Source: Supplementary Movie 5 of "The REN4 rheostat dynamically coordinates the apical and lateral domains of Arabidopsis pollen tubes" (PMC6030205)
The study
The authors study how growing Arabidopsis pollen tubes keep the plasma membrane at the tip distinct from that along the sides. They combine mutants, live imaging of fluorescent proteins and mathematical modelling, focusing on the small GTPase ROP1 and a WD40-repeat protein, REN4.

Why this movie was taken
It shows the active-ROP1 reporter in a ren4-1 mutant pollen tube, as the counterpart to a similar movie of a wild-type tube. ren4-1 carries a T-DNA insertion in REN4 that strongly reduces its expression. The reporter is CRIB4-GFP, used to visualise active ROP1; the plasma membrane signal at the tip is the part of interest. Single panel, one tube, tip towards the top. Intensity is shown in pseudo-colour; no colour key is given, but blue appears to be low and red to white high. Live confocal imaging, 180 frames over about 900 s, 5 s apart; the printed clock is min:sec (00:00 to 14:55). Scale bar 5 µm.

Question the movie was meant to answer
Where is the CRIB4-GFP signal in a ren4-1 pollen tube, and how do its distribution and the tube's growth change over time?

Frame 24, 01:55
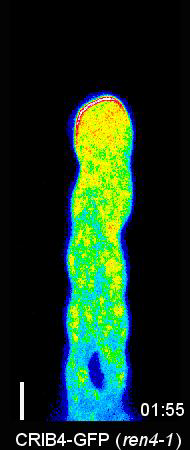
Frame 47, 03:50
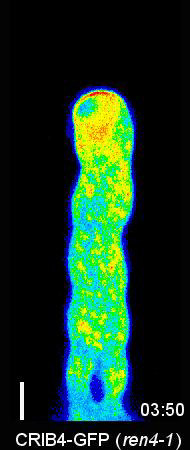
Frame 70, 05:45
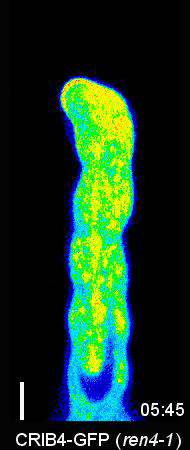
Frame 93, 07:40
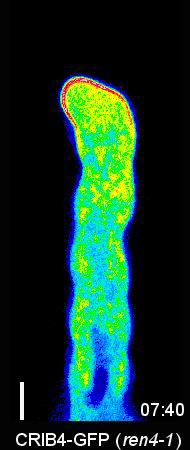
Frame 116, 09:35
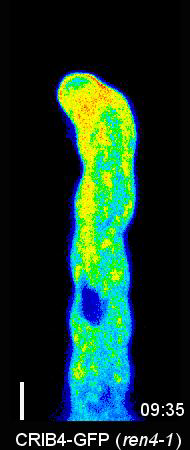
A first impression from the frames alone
Fast extension occurs when membrane active ROP1 is lowest, and stalls occur when it is highest. The new tip pushes out in frames 55–62 with almost no membrane enrichment of CRIB4-GFP. The cap then becomes intense and wide by frame 93 with almost no advance, and it weakens again before and during the push ending near frame 124. Active ROP1 is known to promote exocytosis, so extension at the reporter minimum needs an explanation. Growth may follow ROP1 after a long delay, or growth may itself remove ROP1 by delivering the GAP REN1 or by membrane dilution. Growth peaks are about 5 min apart, far longer than the roughly 49 s oscillation reported for an Arabidopsis tube (PMC5853864). The companion wild-type tube also shows the inverse relation, so it is not evidence for a REN4 defect.

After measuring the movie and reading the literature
Pollen tubes grow fastest when tip ROP1 fades
In the one mutant pollen tube filmed here, and in two tubes without the mutation, the tip surges forward when the active-ROP1 reporter on its membrane is weakest and stalls when it is strongest, a relation the source paper already states and plots.

This pollen tube grows in pulses, and the question was whether its tip advances fastest when the membrane carries the least active ROP1. It does. I converted the pseudo-colour to a scalar, outlined the tube, and measured outward movement and membrane signal along the contour. With phases set from growth alone, the apical signal changed opposite to growth at 4 of 4 phase changes in this ren4-1 tube, and at 9 of 9 stall/fast changes over three tubes. In the first push it falls from 0.87 to 0.57, close to the flank value of 0.51, while growth rises from about 0.4 to 1.8 um/min. Flank membrane does not follow growth in this tube, and the frames show the same thing by eye.

The rule is one of phases, not of moment-to-moment rate. Inside WT fast growth the correlation is slightly positive, the WT cap dips once without a surge, and late in the ren4-1 movie growth creeps up under an unchanged cap. Membrane/cytoplasm ratio gives a weaker link, down to -0.19.

The relation is not a ren4 effect. The WT companion shows it more strongly, and so does Movie 2, recorded in plain green intensity.

Cause is untested. The cap half-change comes from 20 s before to 45 s after the growth half-change, and at or after it in 6 of 7 events. That leaves dilution by growth as a serious rival to removal by endocytosis or inactivation by REN1. A faint positive correlation at a two-minute lead is what a five-minute anti-phase cycle would give. In this one tube with strongly reduced REN4 the cap still collapses, so full REN4 was not needed for the fall there.

The paper already says this. Its Results state that weak ROP1 activity coincides with fast elongation and persistent high activity with slower growth, and call it consistent with earlier observations. Supplementary Fig. 4a plots it, Supplementary Fig. 4d shows kymographs that match mine, and the model in Fig. 6e draws thin active ROP1 for fast and thick for slow growth. The contrast with a 49 s period is weak, since that value came from one representative series.

I looked for something more. The cap flickers at 16-25 s in two of three stalls of this tube, but it follows nearby cytoplasm and fails the same test in the other two tubes. The finding is real, repeats in every available reporter movie, and is already reported.

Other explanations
1. Membrane dilution by growth. For: the membrane half-change came at or after the growth half-change in 6 of 7 events, and lags by about 16 s in Movie 2; within fast frames the fastest part of the contour is the dimmest (median r -0.54 ren4-1 with a wide range of -0.89 to +0.44, -0.86 WT). Against: 1 of 7 events (WT, -20 s); the WT cap dips in frames 7-18 without fast growth. Untested; about 0.35 as main cause.
2. ROP1 leads growth after a long delay. For: r 0.44 when the cap precedes growth by 2 min in ren4-1. Against: an anti-phase cycle of about 5 min gives this automatically; WT shows no positive lobe within 2 min. About 0.1; not separable here.
3. Optical effect of the dark apical zone. For: sub-apical cytoplasm darkens in fast growth (0.64 to 0.47) and membrane/cytoplasm correlates less well, as little as -0.19. Against: membrane/cytoplasm still changes in the opposite direction at 10 of 10 phase changes. About 0.05 as sole cause.
4. Focus, bleaching or display scaling. Against: flank rho -0.02 in ren4-1 (+0.38 in WT, wrong sign for bleaching), and Movie 2 is plain green intensity. About 0.02.

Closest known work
Nearest: PMC6030205 (source, opened) has the same reporter, same relation, same tubes; what is left over is only a growth trace beside the signal for the ren4-1 tube, and the event timings.
PMC5698331 (opened, passages): same reporter; exocytosis feeds ROP1 positively and negatively through REN1; the passages read do not report the growth-phase relation.
PMC5853864 (opened, passages): growth period 48.7 s from a single representative series, calcium spikes of 17.2 s in arrested tubes; no ROP reporter in the passages read. A 5-min pulse does not contradict it.
Hwang et al. 2005, 'Oscillatory ROP GTPase activation leads the oscillatory polarized growth of pollen tubes': title in a reference list only, not opened.
PMC6092427 (not opened; abstract opening only): lily tubes, period about 39 s.

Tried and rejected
Halo bias of the outline (three thresholds, sign unchanged, though membrane/cytoplasm weakens to -0.19). Bleaching or global brightness (flank). A fixed lead or lag (7 events, -20 to +45 s). Tight within-phase coupling (WT fast phase rho +0.27). Fast flicker. Rate spikes in the Movie 2 trace of a check came from uneven duplicated video frames; a check uses one unique frame per second. Movies 1, 3, 6 and 7 carry no active-ROP1 reporter and were not measured.

